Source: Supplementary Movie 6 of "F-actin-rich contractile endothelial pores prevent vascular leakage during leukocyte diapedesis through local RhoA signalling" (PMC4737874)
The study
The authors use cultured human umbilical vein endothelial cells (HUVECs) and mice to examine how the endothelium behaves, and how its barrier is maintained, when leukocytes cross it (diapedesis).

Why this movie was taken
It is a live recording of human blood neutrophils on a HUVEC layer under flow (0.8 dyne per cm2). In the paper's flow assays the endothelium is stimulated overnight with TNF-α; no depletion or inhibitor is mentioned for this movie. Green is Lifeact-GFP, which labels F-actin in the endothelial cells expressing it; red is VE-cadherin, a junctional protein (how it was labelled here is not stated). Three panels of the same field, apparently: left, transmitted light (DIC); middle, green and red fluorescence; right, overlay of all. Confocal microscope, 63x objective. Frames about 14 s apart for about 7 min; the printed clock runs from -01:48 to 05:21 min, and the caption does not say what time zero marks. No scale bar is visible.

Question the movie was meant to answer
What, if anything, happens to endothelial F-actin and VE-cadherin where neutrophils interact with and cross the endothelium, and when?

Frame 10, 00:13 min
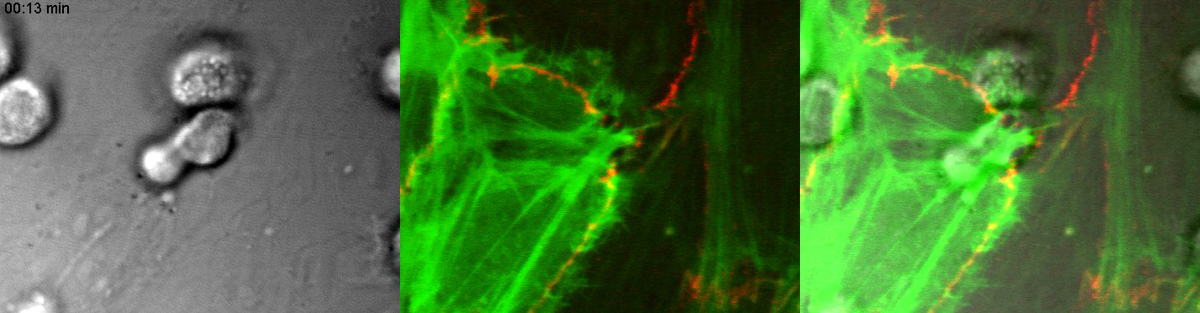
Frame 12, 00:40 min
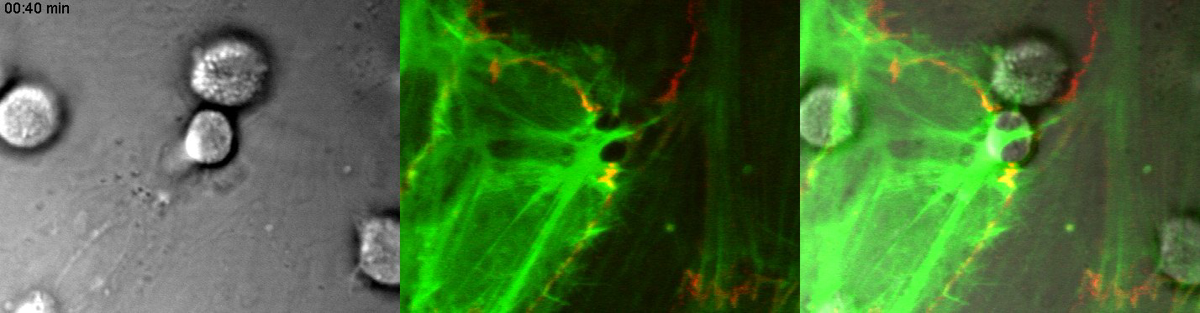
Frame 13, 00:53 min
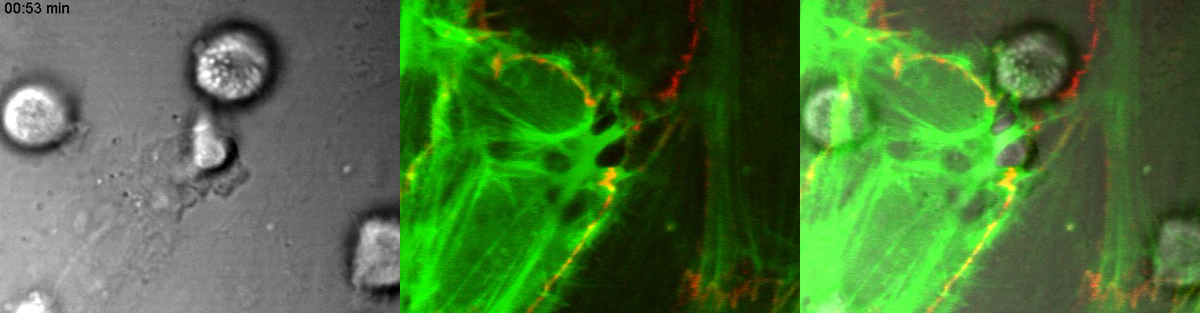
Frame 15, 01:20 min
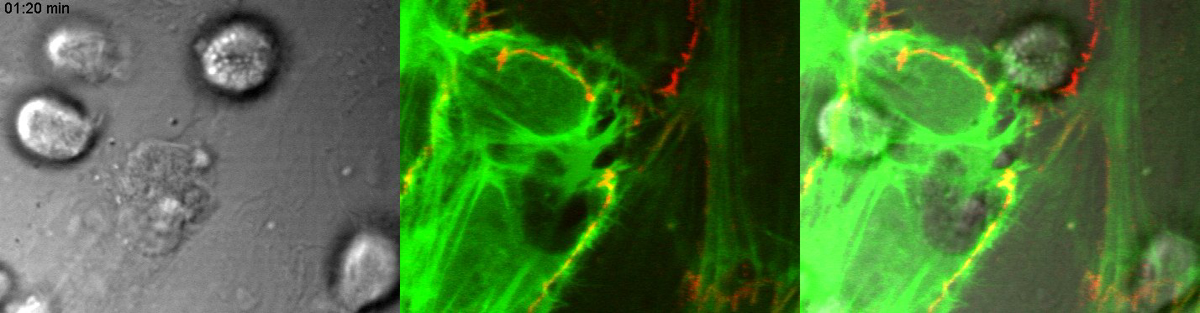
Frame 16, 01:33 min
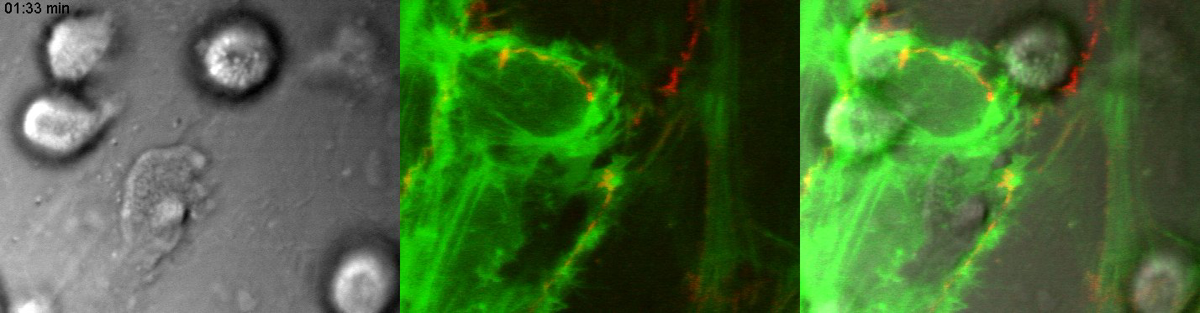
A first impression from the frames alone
One neutrophil opens two pores at once, separated by an actin-rich bridge that holds while the body passes and lets go afterwards. Seen: two dark openings grow together on either side of the bright cell's tip (frames 9-12). They stay separate while the refractile luminal body disappears (13-15). The upper one then fills with crossing Lifeact strands while the lower shrinks to a slit (16-17). Known: diapedesis is usually described as one pore with an actin-rich margin. Inference: the neutrophil may straddle a retained tricellular attachment and send lobes through both sides, or one route may be a dead end. The bridge would then be a load-bearing tether that fails only when the tail has passed. The lower pore may also perforate the bright cell's thin margin, which would mix paracellular and transcellular routes in one crossing.

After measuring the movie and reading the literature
One crossing neutrophil, two gaps, one actin bridge
In the one crossing recorded, two separate dark gaps appeared in the blood-vessel cell layer under a single white blood cell, on either side of an actin-rich strip; the cell's tail finished at the lower gap, while the upper gap stayed dark for at least two more frames with little or no visible cell in it and then filled in.

This is one crossing (1 of 1 in this movie), and the tests that would settle it, a z-stack, a neutrophil membrane dye, labelled neighbours and a leak tracer, do not exist for it. Within that limit, two gaps are there. At a strict threshold both are absent in frames 6-10 and 16-21 and present together in all five frames 11-15. A continuous actin-rich strip separates them, about three times as bright as the dim neighbour, though weaker at its far end. Drift is negligible. Looser thresholds give false gaps in the dim frame 8, so the start before frame 11 is uncertain.

A bright tip with spikes toward the neighbours was there before the crossing, so the strip is probably a retained attachment; this is inference. The luminal body covers both gaps in frames 11-13 and at frame 13 is narrow over the upper and wide over the lower. Then they differ: the tail stays at the lower gap to frame 16, while the upper has texture near background in frames 14-15 (5.6 and 4.0, background 4.0 and 5.4; lower 12.9 and 13.1) and is gone by 16. I read the upper as a side opening, either entered and abandoned or pulled open. It would have stood unplugged for about 14 to 40 s. Whether it was a complete hole is unproven: endothelium over the crawling neutrophil becomes equally dark, and a thin neutrophil sheet could escape DIC.

The tether claim is not supported. The strip weakens in frames 16-17, but the image dims then (nuclear area 197 to 117) and frame 16 has a brightness step between the strip and my reference area, so I cannot correct for it. Load was never measured. The upper gap stays closed through frames 16-21, though the exact closing time shares the focus problem.

No other movie opened shows it (0 of 5), but three are fixed and two lack the labels. In the source paper I viewed Figs 3-6 and Supplementary Fig. 4; Figs 1, 2, 7 and the other supplement pages remain unviewed with no calls left. The paper reports that about half of paracellular crossings use multicellular junctions and treats pores singly. Fig. 5a shows, uncommented, a RhoA-depleted pore divided by a thin actin line with nuclear lobes on both sides. The nearest print result is T cells sending several protrusions before using one site; splitting around an obstacle is known in neutrophil-like cells. What is left is a single live neutrophil example with the order in which two gaps emptied and closed: a new case of a known kind.

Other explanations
All rest on one crossing; options overlap and do not sum to 100%.

1. One opening with an actin strand above or below it. For: single plane; apical protrusions occur at another height (Fig. 3b). Against: broad strip continuous with the tip over five frames, and the two gaps differ in content and closing time. About 25%. Needs a z-stack; not available.

2. Lifted or thinned sheet, not a hole. For: endothelium over the crawling neutrophil is as dark. Against: at frame 14 the upper gap is dark with little or no visible neutrophil below. About 20% for the upper gap, 5% for the lower.

3. Two full routes through which one cell passed. For: pear-shaped body over both gaps at frame 13; subendothelial outline touches the lower tip of the upper gap at frame 14. Against: later tail only at the lower gap. About 20%.

4. Upper gap opened by traction from the resting second neutrophil just above. For: adjacent in DIC. Against: timing follows the crossing cell. About 10%.

5. Mixed junctional and through-cell route. For: a faint rim closes the lower gap on its right at frame 13. Against: VE-cadherin ends directly below it. About 10%.

6. Artefact. Drift is excluded; strip clipping is not seen in frames 11-15. Focus/brightness change is real at frames 16-18 and limits the closing and release times.

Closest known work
Nearest: PMC8121105 (opened, passages): T cells on brain endothelium by EM; each sends numerous protrusions across the layer before the nucleus commits to one site, and tricellular junctions are diapedesis sites. Same: several penetrations per leukocyte, one used. Differs: T cells, fixed, small protrusions. Left as new: a live neutrophil example with two gaps of comparable size around an actin-rich strip and their closing order.

PMC4737874 (source, opened): same movie; actin-rich pores and multicellular crossing; divided pore visible, uncommented, in Fig. 5a.

PMC10150694 (opened, passages): HL60 neutrophil-like cells split into two fronts around an obstacle and retract one; no endothelium.

PMC12454053 (opened, passages): crossing at VE-cadherin-poor gaps and tricellular junctions, then resealing; no paired gaps in passages read.

PMC12053001 (opened, passages): actin-lined pores, protrusive resealing; no paired gaps in passages read.

PMC8437435 (opened, passages): exit under junctional protrusions; no paired gaps in passages read.

PMC5031128 (opened, review passages): pore confinement; no paired gaps in passages read.

PMC8167051 (not opened, search abstract only): neutrophils deform around focal adhesions below the endothelium.

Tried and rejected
Drift as the cause: rejected. Darkness alone as proof of a hole: rejected. Gap onset at frames 9-10 from loose thresholds: withdrawn, because frame 8 gives false positives; the strict threshold starts at frame 11. Strip release: withdrawn as a finding. My earlier 13-27 s for the empty interval was too narrow; the frames bound it to about 14-40 s. No area in square micrometres: no scale bar. Movies 1 and 2 could not test it. Title/abstract searches for multiple-pore or bifurcated diapedesis found no direct match, which is weak evidence of absence.

